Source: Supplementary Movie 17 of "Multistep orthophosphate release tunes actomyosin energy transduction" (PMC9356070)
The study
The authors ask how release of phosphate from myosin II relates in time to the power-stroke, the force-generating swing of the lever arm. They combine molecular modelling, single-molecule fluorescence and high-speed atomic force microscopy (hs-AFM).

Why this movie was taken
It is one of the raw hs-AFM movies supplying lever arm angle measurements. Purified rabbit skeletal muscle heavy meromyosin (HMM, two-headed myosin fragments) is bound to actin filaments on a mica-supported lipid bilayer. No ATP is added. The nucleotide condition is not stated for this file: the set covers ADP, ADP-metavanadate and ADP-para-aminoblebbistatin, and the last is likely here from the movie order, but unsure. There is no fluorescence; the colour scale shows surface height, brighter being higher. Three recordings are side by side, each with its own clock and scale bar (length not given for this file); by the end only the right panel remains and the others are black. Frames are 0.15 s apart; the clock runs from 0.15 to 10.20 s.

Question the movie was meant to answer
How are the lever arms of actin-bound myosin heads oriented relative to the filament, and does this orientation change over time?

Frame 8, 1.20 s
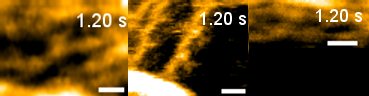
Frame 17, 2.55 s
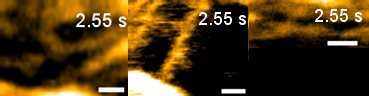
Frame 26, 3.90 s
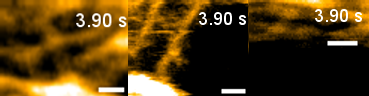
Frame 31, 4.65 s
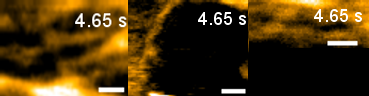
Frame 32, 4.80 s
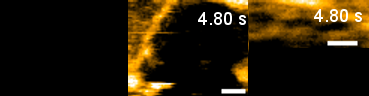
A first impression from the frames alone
The upper arm vanishes, returns to the same site and vanishes again while the lower head holds on. Seen: the upper knob and arm are present to 2.10 s, missing at 2.40 to 2.70 s, prominent at 3.00 to 3.30 s and gone at 3.45 s, while the lower knob and arm stay visible in the same scans. Established: without ATP a strongly bound head should detach slowly, whereas a weakly bound pre-stroke-like head could exchange faster. Inference: this may be unbinding and rebinding of a tethered head, or a lever folding along actin or moving out of the tip's reach. Return to the same place favours a retained molecule over a chance arrival. If it is real exchange, dwell times may report the bound state better than lever angle does in these data.

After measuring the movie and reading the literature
A muscle myosin head blinks off actin
Without added ATP, one muscle myosin head vanishes from an actin filament, reappears at the same spot about half a second later and vanishes again while its neighbour stays, but the scanning tip may have knocked it off.

One upper myosin head in the middle recording goes, comes back and goes again: 1 head, 2 losses, 1 return. What cannot be tested here comes first. There is no tip-force series, no single-headed control and no molecular label, so neither the cause of the loss nor the identity of the returning head is shown.

What is seen is solid. The arm brightness falls from 45-123 to 1-8, rises to 153-202 and falls to 0-9, and the knob on the filament follows. The lower head in the same scans hardly changes, and 756 comparison windows show no such repeated contrast. The knob returns within about 1 nm of its old place. The first reader's times shift slightly: lost by 2.25 s, returning at 2.85 s.

Loss of knob and arm together argues against a lever swing alone. I favour a weakly held head coming off and rebinding, at about 60%. PAB, present here, favours weak attachment. Two measurements count against the simplest reading. A scan-line spike lies at the site in both last frames before loss and in only 1 of 8 other present frames, so the tip may have knocked the head off; my first report wrongly said there was no such spike. The returned arm also reaches about 9 nm further and is brighter, so it may be another molecule or another posture.

A similar on-off-on site appears in 1 of the 2 other movies measured, Movie S16 with vanadate, with streaks in some frames. Other vanadate heads stay mostly visible, as does the single ADP head measured in Movie S12. These few heads cannot support the idea that dwell time reports nucleotide state.

The source paper partly anticipates this. It warns that heads on one filament in weak states may detach and that a site may be refilled, though less likely without ATP. It classes these heads as bound to two filaments, yet no second filament is visible where the arms point. Fig. 6 and Supplementary Figs 14, 15 and 16 show angles and lever positions, not presence and absence.

The nearest known behaviour is the myosin V foot stomp. What remains new is one example in muscle myosin with PAB and no added ATP. Its value is a caution: in this recording, occupancy as well as angle changes between frames. Repeating it at several tip forces, and counting dwell times over many heads, would decide the cause.

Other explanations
1. Tip-provoked release: about 35%, counted inside the 60% above. For: the spike pattern; a reviewer raised tip speed and energy. Against: light tapping (2 nm amplitude, set point about 0.9); the neighbour under the same tip stays; frame 9 has a spike without loss.
2. A different HMM occupies the site: about 18%. For: the paper names this risk for one-filament binding with ADP-vanadate or ADP-blebbistatin; the returned arm differs in reach and brightness. Against: same place within about 1 nm after 0.6 s; but 36-nm-spaced favoured sites would also give this.
3. Head rolls round the filament or arm moves below tip reach without unbinding: about 14%. Pure lever folding does not explain loss of the knob.
4. Feedback, drift or display artefact: about 5%. Lower head stable, null windows small. Parachuting does not fit, as the arm lies on other scan lines than the knob.
5. Contaminating ATP: about 3%. Hexokinase and glucose present.

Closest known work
PMC4256461 (opened), nearest: myosin V foot stomp by hs-AFM; an ADP-carrying leading head briefly dissociates and reassociates on the same filament. Same: brief head loss and return at about 7 fps. Differs: processive myosin V, 1 uM ATP, partner head visible. Left as new: 1 muscle HMM head with ADP and PAB, no added ATP, same-site return.
PMC9356070 (source, opened): states the detachment and re-occupation risk, does not show this event.
PMC6050972 (opened): blebbistatin traps heads in a weakly actin-attached state; ensemble data and models, no single-head imaging.
PMC3601099 (abstract only): myosin VI leading head detaches spontaneously, uncoupled from ATP binding.

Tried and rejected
Filament-wide brightness change: rejected for frames 8-27. Local noise: 756 null windows, largest shared contrast 42 against 81-179. Repeated frames: none in the middle panel before it ends. Movie S7 as the same recording: rejected. My own earlier claim that no spike preceded the losses: withdrawn after a lower-threshold search. A check columns not used because the axis fit was poor. S16c kymograph gave no usable head. Dwell time as a reporter of nucleotide state: not testable with one PAB head, one ADP head and a few vanadate heads.

